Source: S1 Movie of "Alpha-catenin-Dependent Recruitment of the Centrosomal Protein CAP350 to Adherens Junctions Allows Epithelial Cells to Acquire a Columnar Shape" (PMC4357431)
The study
The authors work on CAP350, a microtubule-binding protein known from the centrosome, in cultured MDCKII cells (dog kidney epithelium). They deplete it with lentiviral shRNAs and examine cell-cell junctions, microtubules and cell shape.

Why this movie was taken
It is the control in a calcium-switch experiment. The cells were infected with shm4, a control lentivirus whose shRNA carries four point mutations, and transfected with GFP-α-catenin (green). α-catenin is a cytoplasmic partner of cadherin adhesion proteins. The lentivirus used here carries no GFP, so green reports GFP-α-catenin only, and untransfected cells may be present but unseen. Cells were kept in 4 mM EGTA for 2 h to remove calcium and disrupt cell-cell contacts, then washed and returned to complete medium. Single panel, live imaging at 37°C with a 63× oil objective. The printed clock gives minutes after EGTA removal, 0 to 256 min; 33 frames, about 8 min apart. No scale bar is visible.

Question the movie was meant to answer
In control cells, how do the distribution of GFP-α-catenin and the relations between neighbouring cells change over time after calcium is restored?

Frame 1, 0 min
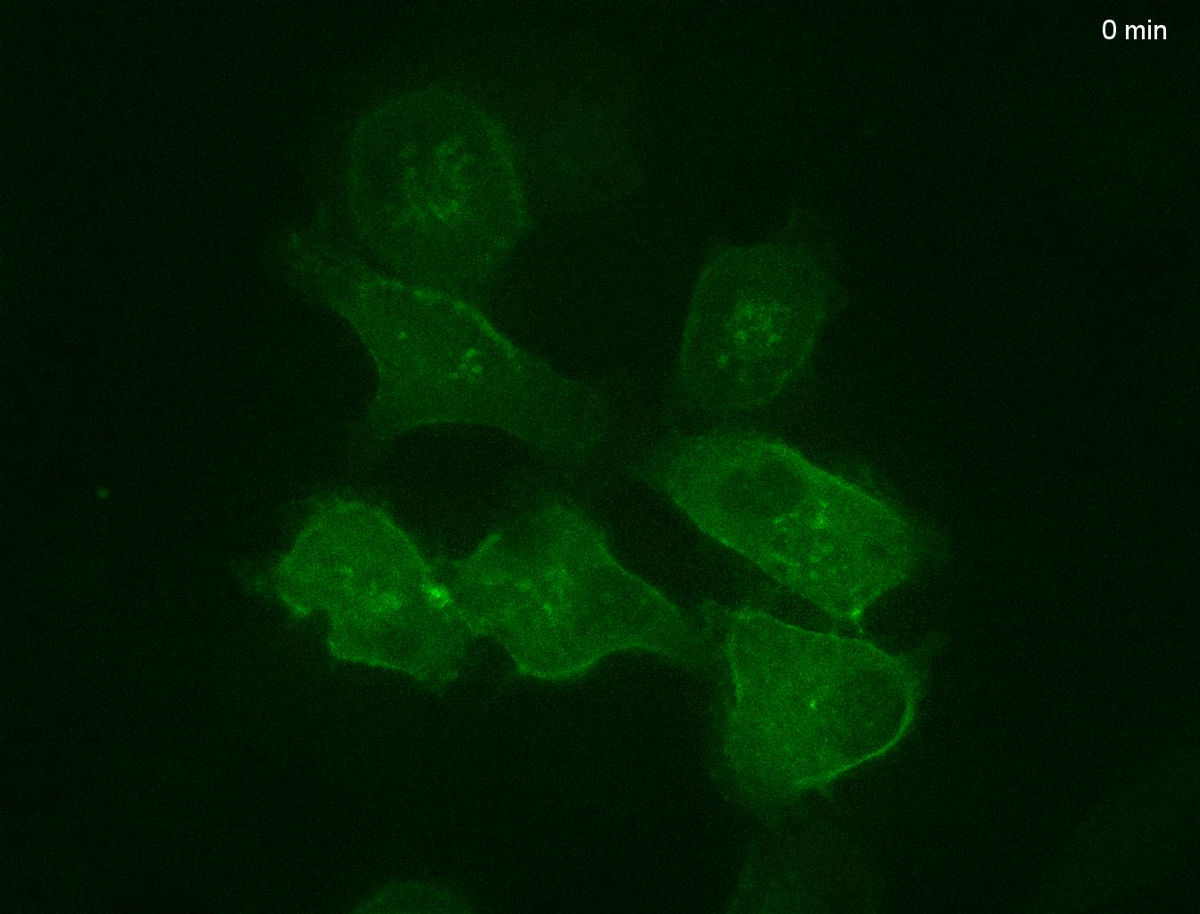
These MDCKII kidney epithelial cells normally hold together through E-cadherin, whose extracellular domains need calcium to stay rigid and bind their counterparts on the next cell. Inside, β-catenin binds the cadherin tail and recruits α-catenin, which couples the complex to actin, so adhesion and cortical tension act on each other. Chelating calcium breaks these bonds, and in other calcium-depleted epithelial cells the junction proteins are then internalised [PMC1444913]. Calcium has just been returned, so the experiment asks how control cells rebuild contacts, with GFP-α-catenin reporting where the catenin pool goes.

At 0 min the cells are largely uncoupled. Most labelled neighbours stand apart with rounded, angular or drawn-out outlines. Only the upper left pair abut, and the line on the elongated cell's facing margin runs on past the contact, so it may be cortex rather than junction. Much of the GFP-α-catenin is spread through the cytoplasm and is weaker over the nucleus where one can be made out. Several cells also hold clustered puncta near the cell centre, probably internalised cadherin–catenin complexes or a recycling or Golgi-associated pool. A rim persists along some apparently free edges, most clearly the lower right cell's curved outer margin, consistent with α-catenin at the cortex, though unlabelled cells could lie alongside. Two small bright foci, where the left-hand lower pair meet and where a cell tip nears its neighbour, may be residual or newly forming adhesions.

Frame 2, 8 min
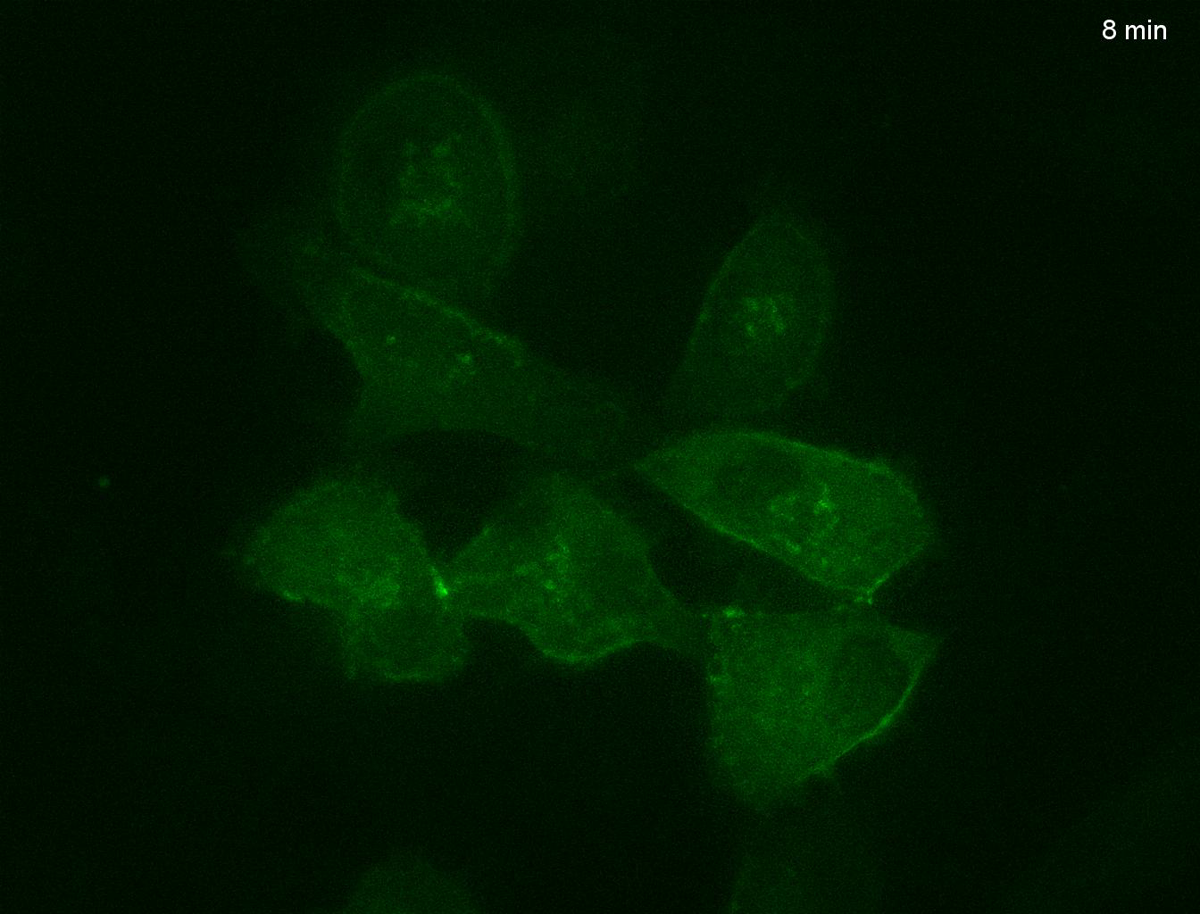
Within 8 min of calcium's return, the cells begin to gather α-catenin at the few points where they touch, while most of their edges stay apart. A new bright focus has appeared at the corner of the lower right cell, where the tapering end of the middle cell reaches it, with a few smaller puncta along the adjacent edge. The two earlier foci persist: the one in the left-hand lower pair is now narrower and drawn out along the contact, and the one below the right-hand cell has become a few puncta bridging toward its neighbour. Their persistence at cell–cell contacts favours adhesions over chance aggregates.

Cadherins already at the surface could probably re-engage this quickly, clustering and recruiting α-catenin and actin locally. The central puncta remain in most cells, so there is no sign yet that this pool is emptying into the contacts. The lower right cell has also become more angular, and the upper right cell more tapered, suggesting active cortical remodelling and protrusion.

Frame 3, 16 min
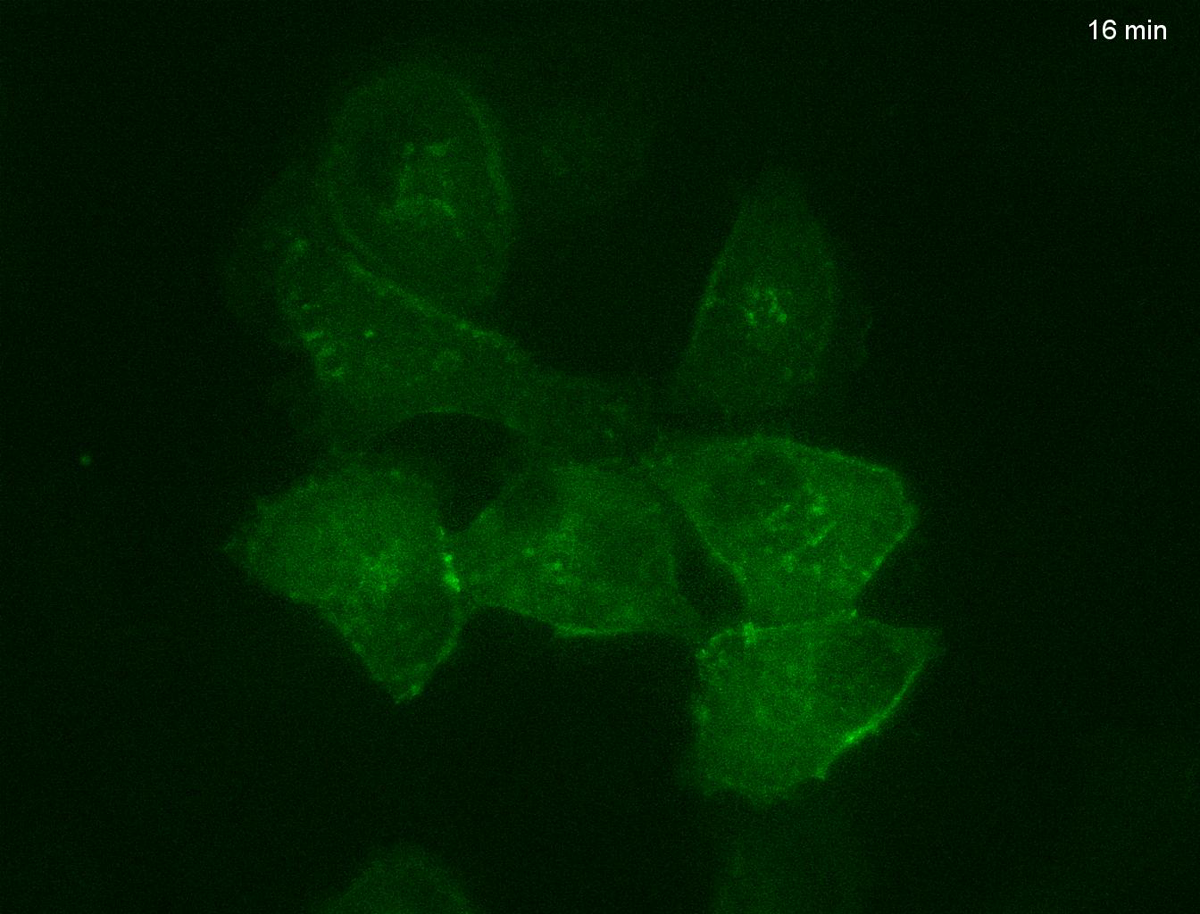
The control cells are now turning point contacts into contact lines, and they do it by spreading onto one another. The right-hand cell, which touched the lower right cell only through a few puncta, has broadened its base along that neighbour's upper edge. A thin, continuous α-catenin line marks the interface, with a brighter focus at its inner end. The middle cell has also widened, so the gap between these three cells has shrunk to a small lens. On its other side, the left-hand focus has lengthened into a row of puncta.

Protrusion probably brings fresh membrane together while cadherin binding stabilises it. In other MDCK work, Rac and Arp2/3 drive this expansion and actomyosin acts at the contact margins, which would fit the bright end focus.

The elongated upper left cell has gained short streaks across its outer edge, perhaps nascent adhesions on radial actin to a faint or unlabelled neighbour. Central puncta persist, so delivery from that pool remains unproven.

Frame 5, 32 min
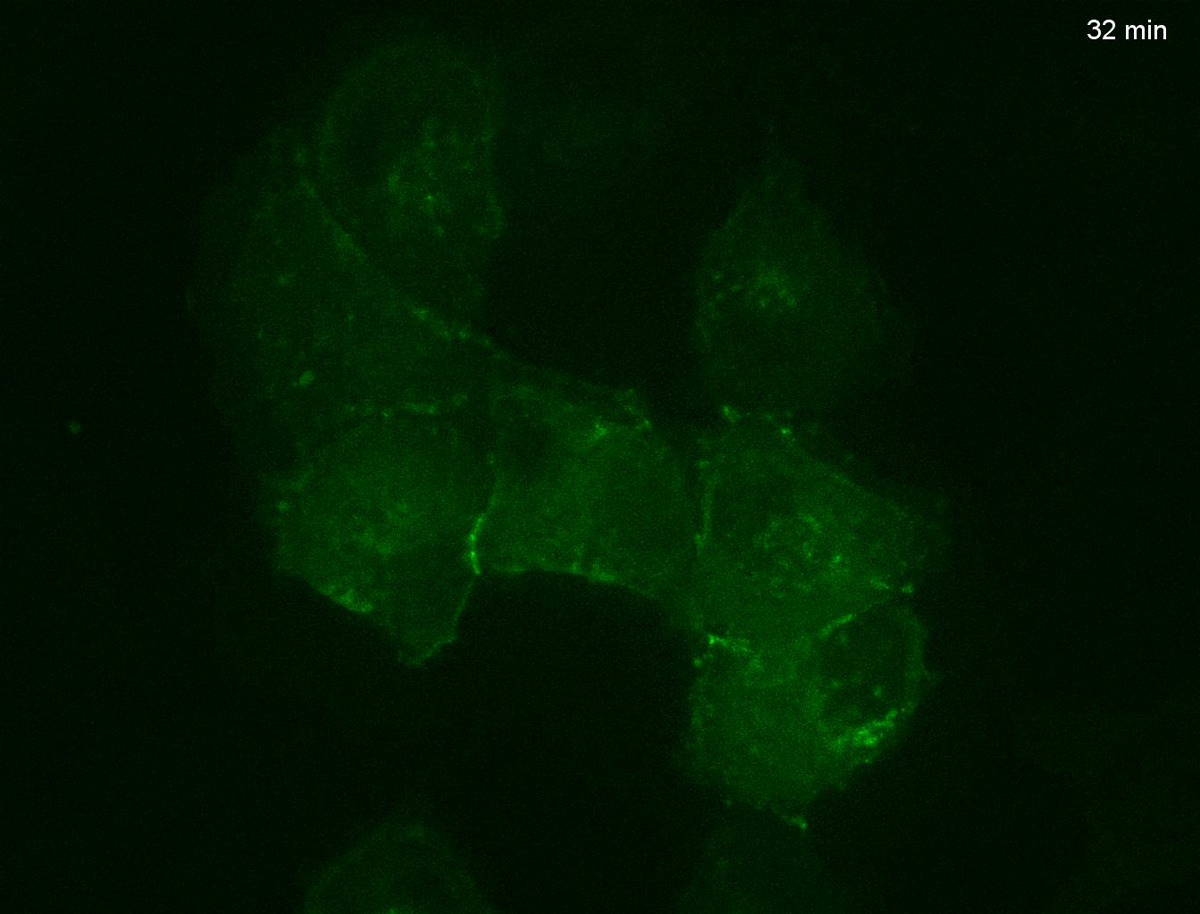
The control cells now close most of the gaps between them, turning scattered pairs into a small connected sheet. The lower left cell and its neighbours spread into the large hole between them, and a row of α-catenin puncta now marks the new border with the elongated upper left cell. The lens-shaped gap has also closed, and puncta have appeared where the right-hand cell reaches the upper right cell. The oldest contact, between the lower left and middle cells, has matured from a row of puncta to a thin, nearly smooth line, probably as clusters merge and actin aligns along it.

Growth is not uniform: the line between the right-hand and lower right cells has broken into separate segments, suggesting that early junctions are remodelled as cells move. The streaks on the upper left cell have largely gone while that cell spread outward, so they were probably not lasting junctions.

The lower right cell is meanwhile dismantling α-catenin on its free side. The band along its outer margin thickened at 24 min and has now broken into bright clumps just inside the edge, as if unpaired cortical complexes were being gathered and perhaps internalised; a collapsing membrane fold could look similar. Central puncta look weaker in some other cells, but the whole field is dimmer, so their depletion is unproven.

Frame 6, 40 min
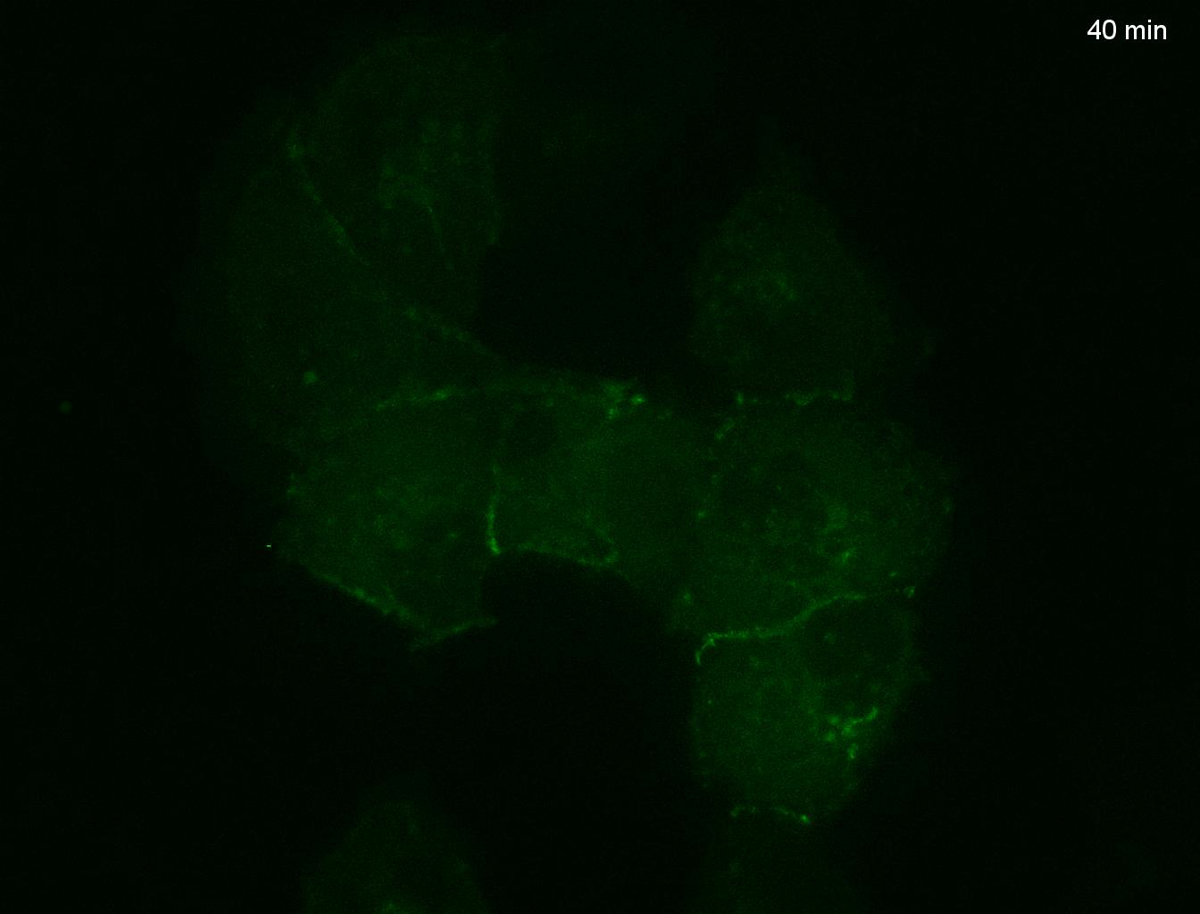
The control cells are now joining separate adhesion clusters into continuous junctions. The border between the right-hand and lower right cells, two segments at 32 min, is a single α-catenin line along nearly its whole length, so its earlier break was a passing gap rather than a failing junction. Puncta have likewise merged into lines between the lower left and upper left cells, and the upper right cell now meets the right-hand cell along a flattened, beaded front. A short arc also marks the lower right cell's contact with the faint cell below.

Clusters probably spread and fuse as α-catenin links them to a shared actin bundle, while tension straightens the border. Contacts mature unevenly: between the middle and right-hand cells, a short line has given way to scattered puncta, perhaps through turnover or a tilted interface leaving focus.

Cytoplasmic and central signal looks weaker as junctions stand out, which fits recruitment, but overall dimming prevents a firm conclusion.

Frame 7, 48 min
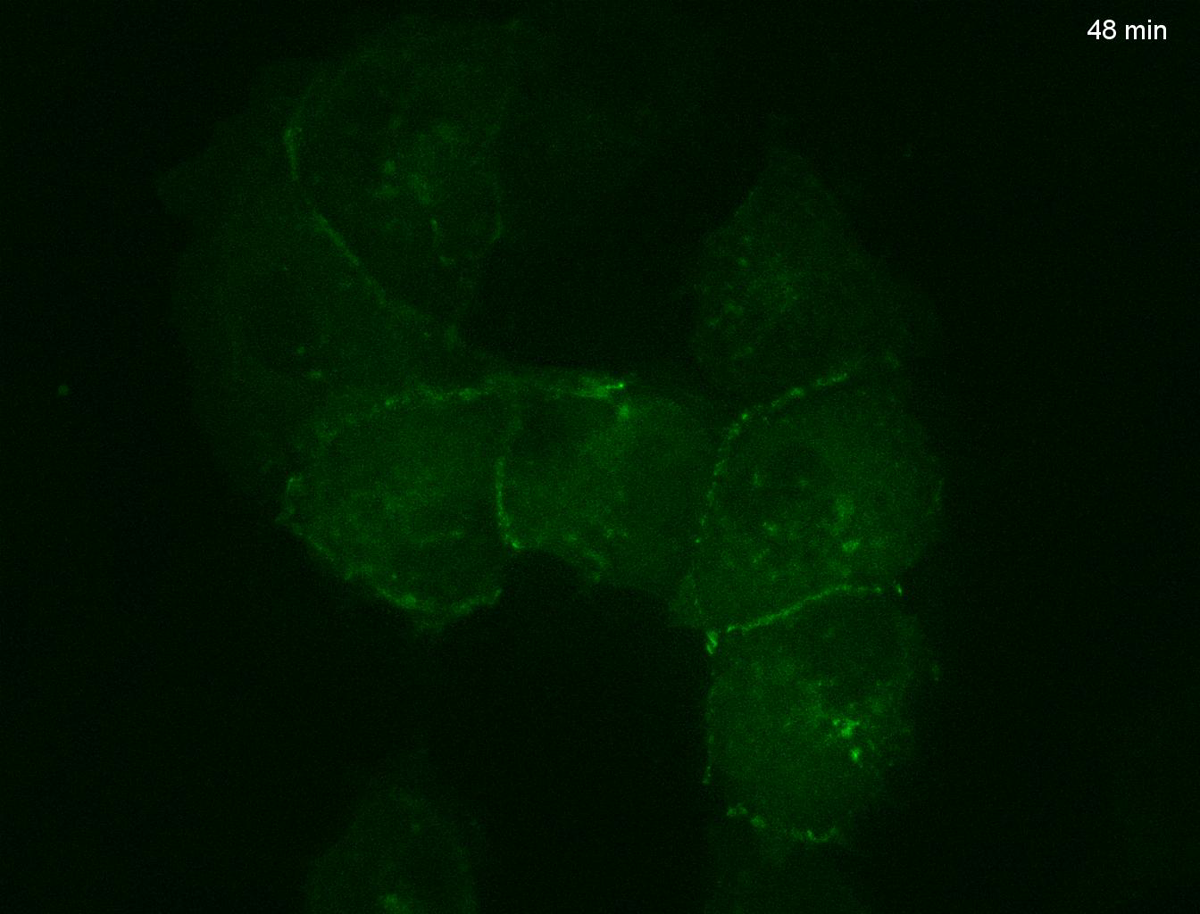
The control cells are extending α-catenin along whole borders and joining those borders at shared corners. Between the middle and right-hand cells, the scattered puncta of 40 min are now a beaded line that runs on around the right-hand cell to its contact with the upper right cell. The puncta were therefore an intermediate stage, not a failing contact. Clusters probably form along the apposed membranes and then fill in. The older border with the lower right cell looks straighter, consistent with tension, and ends near a bright, split focus where three cells meet, a likely point of force convergence.

The upper left pair now share a smoother, more continuous line. The elongated upper left cell's border with the lower left cell continues onto the middle cell, whose upper edge its thin tail overlies. Free margins behave differently from one another: the α-catenin band along the middle cell's open lower margin has shrunk to small patches, yet the lower left cell's equally open lower margin stays lined, so lack of a visible partner does not by itself decide whether cortex holds α-catenin. A thin line has appeared on the lower right cell's open side, perhaps against an unlabelled neighbour.

The lower right cell's outer band has not re-formed; the clumps left from it now sit as bright puncta well inside the cell, which favours internalisation of that free-edge pool. Central puncta are clear again in several other cells, so the weakening noted at 40 min was not lasting depletion.

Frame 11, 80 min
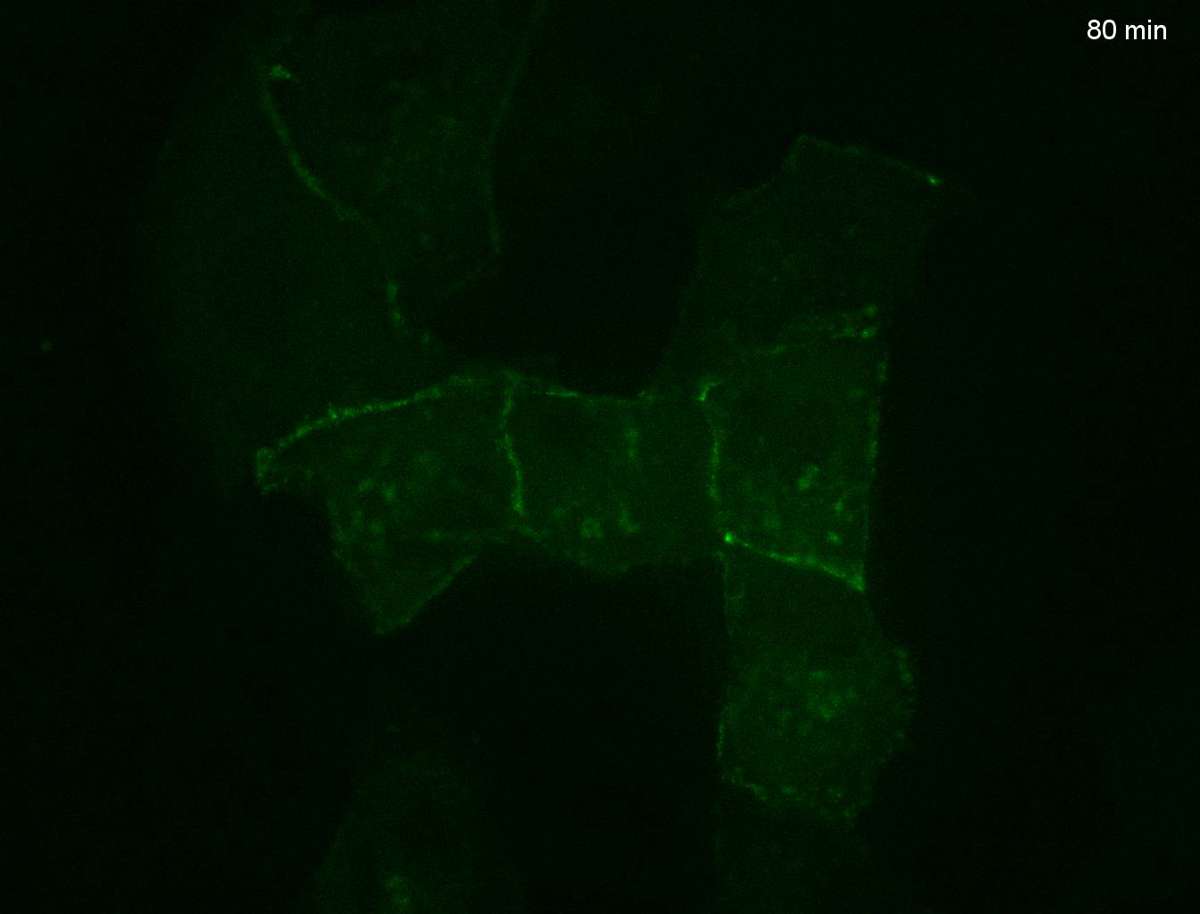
The control cells are shifting from extending contacts to tightening them, and they now look more like a polygonal epithelium. The right-hand cell has changed from round to nearly rectangular. Its border with the lower right cell has shortened and swung to a new angle, with α-catenin concentrated at both ends. The lower left cell's convex free margin has drawn into a point. Actomyosin tension pulling between adhesive corners probably causes this; narrower cells may also be gaining height, which this plane cannot show.

Strengthening is uneven. The border between the lower left and elongated upper left cells is now a thick, continuous band, whereas the line between the right-hand and upper right cells sharpened by 64 min, then loosened into scattered puncta, perhaps under strain.

Straight α-catenin lines have formed on outer edges of the right-hand and upper right cells, from about 64 min. Either unlabelled neighbours lie there or tensed free cortex holds α-catenin, as the lower left cell's open margin already suggested. Central puncta persist; their fading in the lower right cell coincides with general dimming.

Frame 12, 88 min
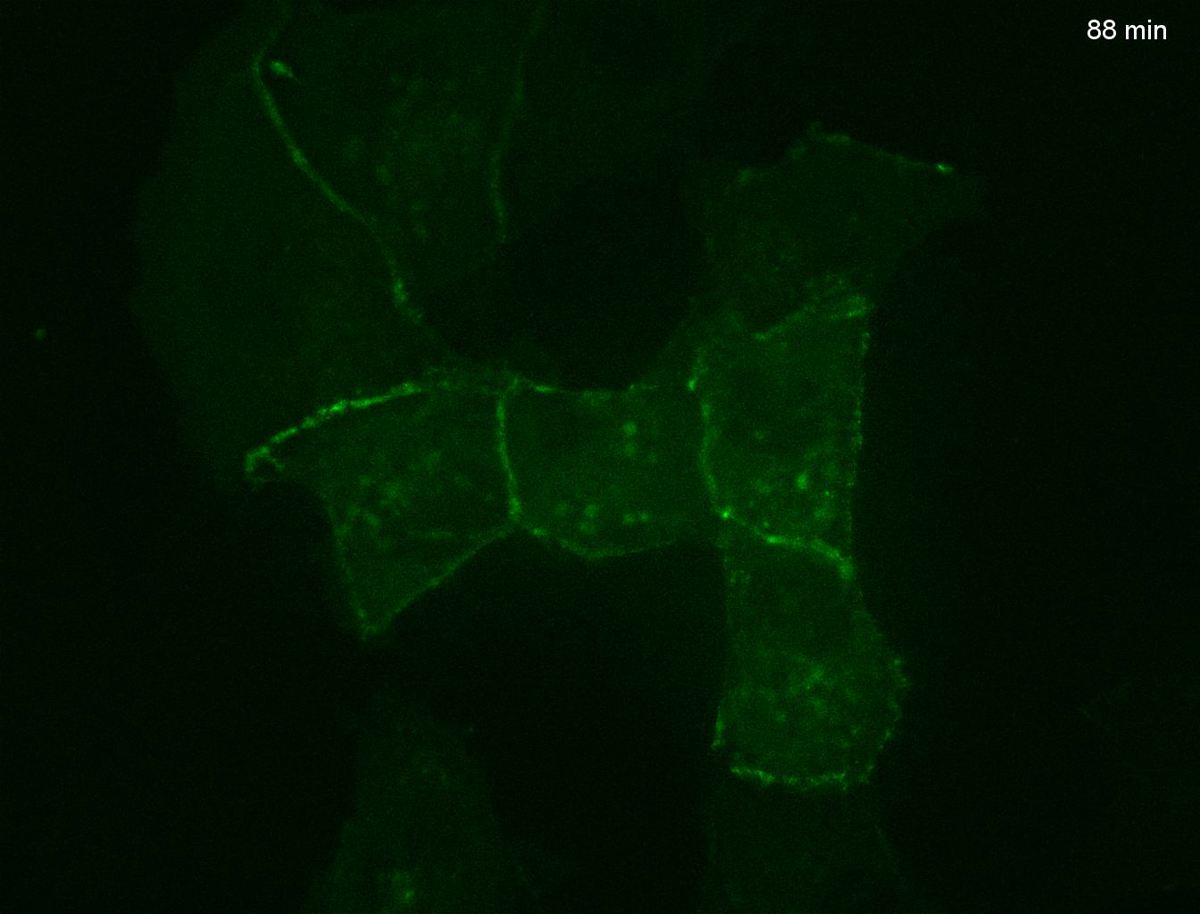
The control cells are now closing the remaining breaks in their junctions and linking borders at shared corners. The α-catenin line between the lower left and middle cells is straighter and runs almost unbroken to its lower corner. The middle–right-hand border now reaches the bright focus where these two cells meet the lower right cell. Puncta at the lower right cell's base have joined into a beaded band against its faint neighbour, and those between the right-hand and upper right cells are regrouping into short lines, so that loosening was at least partly reversible. Local clustering on a shared actin bundle would explain this filling in. The right-hand–lower right border has bent, probably as the balance of tension shifts.

α-Catenin again lines the middle cell's apparently open lower margin, joining the line already present beneath the lower left cell. Open cortex can therefore lose and regain it, perhaps as tension changes, unless unlabelled neighbours lie there. Central puncta are brighter too, so a focus change may contribute to the sharper lines, and that pool is not visibly emptying.

